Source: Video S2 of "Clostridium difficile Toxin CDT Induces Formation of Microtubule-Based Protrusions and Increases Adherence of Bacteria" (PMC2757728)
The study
The authors treat cultured human intestinal epithelial cells, mainly the colon carcinoma line Caco-2, with CDT, an enzyme toxin that ADP-ribosylates actin and blocks its polymerization. They use live and fixed-cell microscopy to examine cell shape and the cytoskeleton.

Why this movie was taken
It is part of the live imaging of microtubule growth. Caco-2 cells were transiently transfected with EB3-GFP, a protein that binds the plus ends of growing microtubules and appears there as short streaks ("comets"); cells with low expression were chosen. The cells had been treated with 20 ng/ml CDTa and 40 ng/ml CDTb for 2 h. Single panel, widefield fluorescence, contrast inverted, so GFP signal is dark on a light background. An arrowhead added by the authors marks a place to watch. Pictures were acquired every 2 s; the printed clock (min:s) runs from 00:00 to 04:05. The black bar at the bottom is 5 µm. No untreated cell is shown.

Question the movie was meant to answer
In a toxin-treated cell, how do the EB3-GFP-labelled microtubule ends move over time, and what do they do near the cell edge?

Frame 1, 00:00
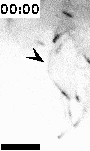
Microtubules in this Caco-2 cell are still growing after 2 h in CDT, because EB3-GFP forms discrete comets, roughly 1 to 2 µm long, in both the thicker cytoplasm and the thin periphery. EB3 recognises the freshly added tubulin at a plus end and leaves as that lattice matures, so a comet reports growth, while a paused or shrinking end loses it. In other epithelial cells, plus ends reaching the actin-rich cortex usually pause, are captured or switch to shrinkage. CDTa ADP-ribosylates actin monomers and CDTb delivers it into the cell, so the experiment asks what growing ends do when that cortex is probably weakened.

Several comets already lie far from the dense cytoplasm, the outermost about 12 to 13 µm beyond it, in line with others along narrow, curved paths. A faint haze, probably unbound EB3-GFP, shows a thin sheet of cytoplasm beyond the thick part, and the farthest comets are outside it. Those microtubules are probably inside thin, membrane-covered extensions, although the membrane is not labelled. The outermost comet is densest at its distal end and fades toward the cell, suggesting outward growth, but one frame cannot prove direction. At the arrowhead, only a faint curved line follows the sheet's margin, perhaps weak EB3 along a microtubule; no distinct comet is there yet. Without an untreated cell, none of this can be assigned to CDT from the movie alone.

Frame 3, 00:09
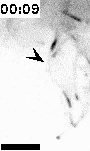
Most microtubules in this region are elongating outward while a few near the tips have stopped, so growth has not halted across the treated cell. Three well-defined comets, one in the thick cytoplasm, one approaching the marked margin and one in the periphery, each advance about 1 to 1.3 µm in 9 s, or 0.11 to 0.14 µm/s. That is slow compared with about 0.33 µm/s for EB3 comets in fibrosarcoma cells (PMC8606533), but cell type and conditions differ. The peripheral comet turns as it advances, so its microtubule is probably guided by the narrow space or by existing microtubules. A fainter comet moves ahead of the one nearing the arrowhead, so at least two ends are converging on that margin.

The outermost comet advances only about 0.15 µm. Its tail fades while the tip becomes a denser, compact spot: the older lattice is losing EB3, but the end itself is not. This fits very slow growth or a recent pause, perhaps at the extension's tip, and weakens my earlier suggestion that it was growing outward at normal speed. A neighbouring short comet also stalls, and a faint one near the cell body fades.

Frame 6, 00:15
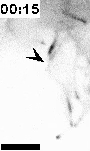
Growth continues at the same pace in three plus ends but stalls farther out, so each end is behaving individually. The comets in the thick cytoplasm, beside the arrowhead and in the periphery each advance about 0.6 µm in 6 s, again near 0.1 µm/s. The thick-cytoplasm comet dims without slowing, so its microtubule may simply be tilting out of focus.

The faint end ahead at the arrowhead moves less and blurs while the stronger comet closes in; it is probably slowing at the margin, and the follower seems to share its path. Farther out, two EB3 lines that met in a V fade to small spots, as expected if growth there slows and the lattice behind matures. The short neighbouring comet stays put and weakens.

The outermost spot is stationary yet keeps its EB3. A full pause should clear it within seconds, so my earlier reading needs loosening: very slow growth against the tip, or EB3 held there some other way, is also possible.

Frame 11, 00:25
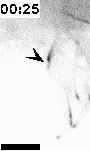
The two plus ends beside the arrowhead are still growing, one behind the other along the margin. The stronger comet advances about 1.1 µm in 10 s and the faint one ahead by a similar amount, so both hold near 0.1 µm/s and keep their spacing. This corrects my earlier reading that the leader was slowing. The follower also bends to stay along the margin, so it probably tracks the first microtubule or is deflected by the edge, rather than stopping on contact.

Farther out, the peripheral comet extends into the apex of the V, where two other ends had stalled; microtubules are probably converging in one narrow tip. The short neighbour stays in place but regains EB3 signal, so its weakening was not a lasting loss. The outermost spot dims without moving, favouring stalled growth, though focus shifted during this interval and makes intensity less reliable. In the thick cytoplasm, the comet advances only about 0.4 µm and thins, so that end may be slowing.

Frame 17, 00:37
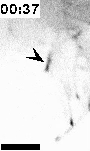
The follower at the arrowhead has caught up with the leading microtubule end rather than stopping: its EB3 peak advances about 1.2 µm in 12 s, still near 0.1 µm/s, while the leading front gains only about 0.4 µm. Their signals now merge near the front of one long streak along the margin, so the leader probably slows while the follower grows beside it.

In the extension, the dense comet slows near the apex of the V and shortens to a compact spot, as expected when lattice matures faster than new tubulin is added. The end that had come down the other limb of the V and stalled there grows again: its faint signal passes the apex and continues toward the outermost spot at about 0.07 µm/s. That limb and the outermost spot therefore probably share one microtubule path, with the dense comet's end stopping beside it. The outermost spot itself hardly moves.

At the base of the thin periphery, a new comet appears and travels obliquely across the outward paths at about 0.12 µm/s, so not all growth there is radial. The thick-cytoplasm comet was reaching the field edge, so its apparent slowing earlier was not reliable.

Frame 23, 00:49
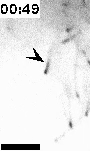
The leading microtubule tip at the arrowhead has nearly stopped where the diffuse cytoplasmic EB3 ends, apparently at the edge of the cell sheet, while another end grows up behind it. The tip gains only about 0.3 to 0.4 µm in 12 s, mostly early on, and becomes a compact EB3 spot. The dense follower ran without a break into this spot, so the streak now distinct about 1 µm behind is probably a third end; it closes up during the interval. The stalled tip keeps its EB3, suggesting slow growth against a barrier rather than an immediate switch to shrinkage.

The same slowing appears elsewhere near the edge: the end at the V's apex creeps about 0.3 µm, and a comet reaching the neighbouring margin advances, then nearly halts. In the first 4 s the outermost spot brightens and shifts outward by about 0.25 µm. It then drops sharply as focus changes and recovers only a little, so this interval cannot show whether growth there has ended.

The oblique comet still averages about 0.13 µm/s and now points toward the track leading to the arrowhead, so it may feed that bundle.

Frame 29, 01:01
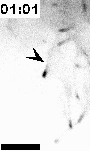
The microtubule ends gathered at the arrowhead track's tip move slowly past the edge of the diffuse cytoplasmic EB3. The trailing streak collapses into one dense EB3 spot while the tip gains only about 0.5 µm in 12 s (0.04 µm/s). Several ends overlapping would explain the stronger signal, and its persistence suggests slow growth against a resistance that yields. The haze edge stays where it was, so these ends are probably entering a narrow protrusion.

The oblique end advances about 0.5 µm in 4 s, then nearly stalls and dims where its path would bend into the arrowhead track, so it has not joined that bundle. Deeper in the cell, an EB3 spot lengthens into a comet, probably as its microtubule swings or grows into the focal plane.

Near the other margin, the nearly halted end grows again, covering more than 1 µm along a curve toward the V's apex, where another end stays put with its EB3. The outermost spot regains EB3 for several seconds and then weakens again, barely moving; an end arriving along the path past the apex may have contributed.

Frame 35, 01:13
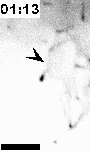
Growth at the arrowhead resumes briefly, then almost stops, while another microtubule end grows in behind it. The dense comet gains about 0.5 µm in the first 6 s (near 0.09 µm/s), but only 0.1 to 0.2 µm in the next 6 s. It keeps its EB3 throughout, so the overlapping ends are probably still adding tubulin against resistance. They may be pushing the margin outward, but the unlabelled membrane leaves that open.

The oblique end did not stall lastingly, as I had implied. Its faint front advances about 1.2 µm (0.1 µm/s) and curves into the arrowhead track, so it is probably becoming the next microtubule along that path.

The curved end reaches the V's apex and its EB3 trail thins, while the spot already there stays put, so the two microtubules now converge there. In the thick cytoplasm, an end still advances at about 0.12 µm/s, so the slowing is local to the tips rather than cell-wide.

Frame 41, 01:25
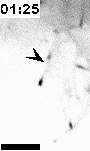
The overlapping ends at the tip of the arrowhead track creep on beyond the haze edge, while the microtubule behind them takes up the same path. Their dense comet gains about 0.5 to 0.6 µm in 12 s (near 0.05 µm/s) and keeps its EB3, so tubulin is probably still being added slowly. The trailing end grows in bursts, hardly advancing for about 6 s, then covering about 0.5 µm in the last 4 s (near 0.13 µm/s). It is now beside the arrowhead, roughly 3 µm behind the leaders.

The curved end that had reached the V's apex does not stop there. Its faint signal emerges on the far side and moves about 0.6 µm toward the outermost spot, while the dense apex spot stays in place. The two are therefore separate: one end is halted with its EB3, and another passes it along the path from the neighbouring margin, as an earlier faint end did.

At the thick cytoplasm's border, another end halts and loses its trail. A peripheral streak beyond it strengthens without its inner tip advancing, perhaps because another end overlaps it. The thick-cytoplasm end still moves at about 0.09 µm/s.

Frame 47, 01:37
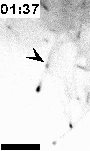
The overlapping microtubule ends ahead of the arrowhead have sped up, which weakens my picture of a tip held by a firm barrier. Their dense EB3 comet advances about 0.9 to 1.0 µm in 12 s, steadily near 0.08 µm/s. It now lies almost 3 µm beyond the diffuse cytoplasmic EB3, whose edge has not moved with it, so these ends are most likely growing inside a narrow outward protrusion, filling it or helping to push it out. The trailing end passes the arrowhead at nearly 0.1 µm/s and keeps its roughly 3 µm lag.

Beyond the V's apex, the passing end covers about 1.2 µm more at about 0.1 µm/s and nears the outermost spot, while the apex spot stays put. The outermost spot strengthens and shifts outward by about 0.2 µm before that end arrives, perhaps as slow growth resumes there. The halted end at the thick cytoplasm's border loses its EB3, so its growth has probably stopped, while the nearby thick-cytoplasm end runs outward at about 0.14 µm/s toward the thin periphery.

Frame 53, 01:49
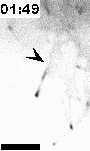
A new microtubule end is growing freely along the path taken by the slower leaders, so the arrowhead track still permits fast assembly. The trailing EB3 spot stretches into a comet about 1.5 µm long, and its front gains about 1.6 µm in 12 s (0.13 µm/s), fastest in the first 4 s. Lengthening is expected when tubulin is added faster than the lattice behind matures. The leaders' dense comet advances only 0.7 µm (0.06 µm/s), so the lag is shrinking. Slowing is therefore greatest at the tip, probably because the leaders meet resistance there, although they keep creeping outward.

At the other margin, an end covers about 0.6 µm in 4 s, then stalls as a spot. The transverse peripheral streak also contracts to its inner tip, suggesting halted growth. The end entering from the thick cytoplasm fades within about 6 s, by stopping or leaving focus. The V's apex end stays put. The end that passed it reaches the outermost spot and can no longer be separated from it, yet that spot weakens and advances less than 0.1 µm, so one arrival is not enough to restart growth there.

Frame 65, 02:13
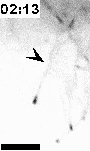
The trailing microtubule end catches up with the slow leaders, renewing EB3 at the tip of the arrowhead track. Its front runs about 2.2 µm in 16 s (near 0.14 µm/s). Meanwhile the leaders hardly move for 8 s and their EB3 dims strongly, as expected if they pause. When the follower arrives, the tip becomes dense again, jumps about 0.25 µm in 4 s, then creeps on. The persistent EB3 spot is therefore probably maintained in part by successive microtubules, which weakens my reading of continuous slow growth by the same ends.

Beyond the V's apex, the outermost spot, which had crept about 1 µm outward since the start, moves inward by about 0.45 µm in the last 6 s while keeping EB3. The apex end beside it stays put, so the field has not drifted. Shrinking ends normally lose EB3, so the protrusion tip may be retracting, or its microtubule sliding or buckling. The end stalled at the nearby margin resumes growth toward the apex, covering nearly 2 µm. In the thick cytoplasm, two new comets head toward the periphery.

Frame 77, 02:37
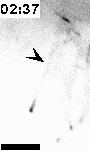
The microtubule ends at the tip of the arrowhead track are growing outward again, slowly but continuously. The front gains about 0.3 µm in the first 8 s, then about 0.8 µm over the next 16 s (near 0.05 µm/s). At 02:27 to 02:29 a second EB3 spot becomes distinct about 1.2 µm behind the tip and advances about 0.8 µm in 8 s, making the comet look long and tapered. A staggered end has therefore probably resumed growth inside the track; none is seen entering past the arrowhead. The tip was already moving before this spot appeared, so its advance did not begin with that arrival.

In the thick cytoplasm, two growing ends cross and separate without stopping: one turns off toward the other extensions, while the second heads for the arrowhead track and fades. Another end soon follows the first one's oblique path at about 0.13 µm/s.

The V's apex end stays put and dims, and the end approaching it creeps and fades. The outermost spot keeps moving inward until about 02:19, roughly 0.75 µm in 12 s in all, then turns and slips slowly outward by 0.1 to 0.2 µm. A brief pullback of that extension's tip is therefore likelier than continued retraction.

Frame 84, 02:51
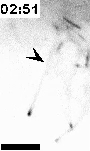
A new microtubule end is growing into the arrowhead track while the ends at its tip keep creeping outward. A faint comet at the track's entrance advances about 1.4 µm in 14 s (0.1 µm/s) and bends toward the arrowhead. It is probably the end I described as fading, which may only have left focus. The tip gains about 0.5 µm (0.04 µm/s) and its EB3 trail shortens into a compact spot, probably as the staggered end behind it closes up.

In the thick cytoplasm, the oblique end still grows near 0.12 µm/s, but its EB3 streak more than doubles to about 2.5 µm because the rear barely moves. Unchanged speed argues against faster assembly; a second end behind, or more lattice lying in focus, is likelier.

The end approaching the V's apex along the neighbouring margin probably reaches it, as its separate signal disappears there. EB3 now faintly links the apex to the outermost spot, consistent with a shared microtubule path, though sharper focus helps reveal it.

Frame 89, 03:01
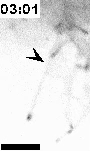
The new microtubule end keeps growing quickly into the arrowhead track, while those already at the tip slow again. Its front advances about 1.0 to 1.2 µm in 10 s (0.1 to 0.12 µm/s) and reaches the arrowhead, and its EB3 trail lengthens to roughly 1.6 µm, consistent with sustained tubulin addition. The tip gains about 0.5 µm, most of it in the first 4 s, and its EB3 then dims. Focus softens here, but the slowing itself supports assembly being limited locally at the tip, before this follower arrives.

Just beyond the V's apex, a second EB3 spot becomes distinct about 0.8 µm along the path toward the outermost spot, strengthening while the apex and outermost spots weaken. It continues the track of the end that came in along the neighbouring margin, so that end has probably passed the halted apex end, as others did before it, strengthening the case for a shared path.

In the thick cytoplasm, the oblique end still advances at about 0.12 µm/s. In the nearby periphery, a streak collapses toward one end with little advance, as expected when growth stalls.

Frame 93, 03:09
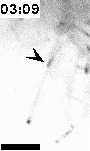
The new microtubule end is now growing past the arrowhead faster than before, while those at the protrusion tip resume their outward creep. The follower's front advances about 1.3 to 1.4 µm in 8 s (0.16 to 0.17 µm/s), and its EB3 comet sharpens as it enters the narrow track, so tubulin addition is clearly not limited there. The tip gains about 0.5 µm (0.06 µm/s) and regains a dense, compact EB3 spot while the follower is still nearly 8 µm behind. The slowing I described was therefore brief, and its recovery did not need a new end to arrive.

Beyond the V's apex, the EB3 spot on the shared path stretches outward by about 0.6 µm as signal at the apex weakens. This strengthens the case that the margin end has passed the apex and is leaving maturing lattice behind. The outermost spot brightens with only a slight outward shift, before that end reaches it.

In the nearby periphery, the stalled end gains about 0.4 µm toward the extensions, probably renewed growth.

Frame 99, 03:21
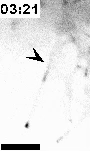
The microtubule end passing the arrowhead is still elongating quickly along the protrusion, while the ends at its tip creep. The follower's front advances about 1.8 to 1.9 µm in 12 s (0.15 to 0.16 µm/s), against about 0.5 µm (0.04 µm/s) at the tip, narrowing the gap to roughly 6 µm. The tip's EB3 spot nevertheless becomes denser before the follower arrives. Brightening without faster growth is better explained by several ends lining up there, or by slower lattice maturation, than by accelerated assembly.

The end that passed the V's apex reaches the outermost spot; the EB3 there then dims, with little further advance, so it has probably slowed on arrival. Meanwhile the weak apex spot shifts about 0.8 µm back toward the cell body, mostly in the last 4 s, and leaves its old position empty. That end or the membrane around it has probably been pulled back after staying put for so long; a new end appearing there by chance is less likely.

At the thick cytoplasm's border, a comet appears, advances only about 0.5 µm in 8 s and dims. The nearby peripheral end stays nearly put, so its renewed growth was not sustained.

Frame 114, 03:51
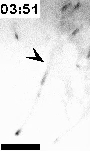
The ends at the arrowhead protrusion's tip keep growing outward without a fresh arrival, while a second follower starts behind the first. The tip gains about 1.6 µm in 30 s (0.05 µm/s), fastest between 03:25 and 03:37 (near 0.08 µm/s), and its path curves sideways. Its dense spot becomes a short tapered comet, consistent with net tubulin addition. A growing or gently bending protrusion could explain the curve, though the membrane remains unseen.

The first follower dims and advances about 2 µm (0.07 µm/s), half its earlier speed, so it slows well short of the tip. Behind it, a new comet passes the arrowhead at about 0.12 µm/s, so the track still supports fast growth.

The V's apex spot is gone. The outermost EB3 spot compacts and shifts slightly outward, then fades. A faint line now runs almost straight from it to the neighbouring margin, along the path the passing ends took, so the outermost spot probably belongs to that margin's microtubules rather than to the end that had sat at the apex. In the thick cytoplasm, several new comets appear, showing that its supply of growing ends continues.

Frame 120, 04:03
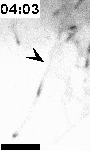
Fast growth in the arrowhead protrusion continues behind a slow tip. The second follower covers about 1.6 µm in 12 s (0.13 µm/s) with a tapered EB3 comet, while the tip gains only about 0.4 µm (0.035 µm/s) and its EB3 thins, most clearly in the last few seconds. Tubulin is therefore probably added more slowly than the lattice matures. The first follower's faint spot advances about 1.1 µm in 10 s (near 0.11 µm/s) before it is nearly lost, so its slowing was temporary; a weak EB3 spot need not mean a stalled end.

At the neighbouring margin, an end lengthens its trail but moves at about 0.06 µm/s, so slow growth is not unique to the protrusion's tip. On the opposite side, another runs outward at roughly 0.13 µm/s, with a second behind it. The outermost EB3 spot is almost gone, suggesting growth there has stopped. In the thick cytoplasm, a new comet appears behind one heading outward, so plus ends still feed the periphery.

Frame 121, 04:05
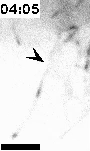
Microtubules are still growing as the movie ends, with no new behaviour in these last 2 s. The second follower in the arrowhead protrusion moves outward by roughly 0.1 to 0.2 µm, a comet heading out of the thick cytoplasm by about 0.3 µm and the one at the neighbouring margin by about 0.2 µm. Meanwhile the protrusion's tip shows no clear advance but keeps its EB3 spot. One frame step is too short for reliable rates, and the slight dimming of several comets is within the flicker between frames.

Over the movie as a whole, ends in this CDT-treated cell grow at about 0.1 to 0.15 µm/s up to the periphery, then mostly slow near the edge. The arrowhead ends nevertheless kept creeping several micrometres outward, with others following the same path. That would fit microtubules extending protrusions where cortical actin is weakened, but neither membrane, actin nor an untreated cell is shown.

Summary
EB3-GFP binds freshly added tubulin, so each comet reports a growing microtubule plus end and fades when growth stops. In this CDT-treated Caco-2 cell, ends kept leaving the thick cytoplasm throughout, mostly at 0.1 to 0.15 µm/s, so assembly was not blocked. By about 00:49 several ends, probably three, had gathered near the arrowhead and slowed where the diffuse cytoplasmic EB3 ends. Their dense comet then crept about 9 µm past that edge by 04:05, averaging near 0.05 µm/s, probably inside a narrow protrusion. Followers ran faster along the same track: one caught the tip by about 02:13, a staggered end closed on it after 02:29, another passed the arrowhead around 03:09, and the last was behind the tip at the end. In the neighbouring extension, one end sat at the V's apex with its EB3 from about 00:37 to 03:01. Three others passed it from the nearby margin toward the outermost spot, beginning about 00:29, 01:19 and 02:59. That spot crept about 1 µm outward, pulled back about 0.75 µm between 02:07 and 02:19, then edged out again and faded. CDT-modified actin might make the cortex easier to push, but no membrane or actin is visible.

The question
Plus ends mostly grow outward, often along shared and curved paths, and do different things near the edge. Some keep EB3 while almost stationary (V's apex), some fade on arrival (outermost spot, 03:21 and 04:03), and those past the arrowhead slow at the edge but continue outward (00:49, 01:49, 03:01, 04:05). Comets follow earlier tracks (00:25, 01:13, 03:01). The movie answers clearly how labelled ends move, but only partly what they do at the edge. The membrane is unlabelled, shrinking microtubules are invisible to EB3, and one cell without an untreated comparison cannot attribute the behaviour to CDT. The study's DIC movie of other treated Caco-2 cells shows thin protrusions at about 2 h that were absent when toxin was added, and such toxins are known to induce microtubule-based protrusions (PMC4179152), so the protrusion reading is plausible.

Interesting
1. The arrowhead tip advances at nearly the same average rate over three successive minutes, while followers behind it mostly grow two to three times faster. The slowing begins where the cytoplasmic haze ends. Protrusion elongation or membrane load may limit the tip; local tubulin supply is an alternative. The speed difference is firm, the cause a guess. Imaging membrane and tubulin together, then altering membrane tension, would test it.

2. EB3 persists for more than two minutes at the nearly static V's apex, although each stretch of lattice keeps EB3 for only about 2 s in other cells (PMC8606533). No fresh comet is seen coming down that limb, so replacement by new arrivals is hard to support; slow growth while the lattice slides back, or EB3 held there, remain possible. Confidence in persistence is high, in mechanism low. Tubulin speckles plus EB3 photobleaching could separate these.

3. One extension lengthens steadily while its neighbour advances, pulls back and loses its EB3. The pullback falls in a gap of about 90 s when no new end reaches that tip, and the arrowhead tip stalls until a follower arrives at about 02:01. Repeated arrivals may sustain a protrusion, but the arrowhead tip also recovers without one (03:09). Confidence is low. Cutting incoming microtubules by laser, with a membrane label, would test dependence.

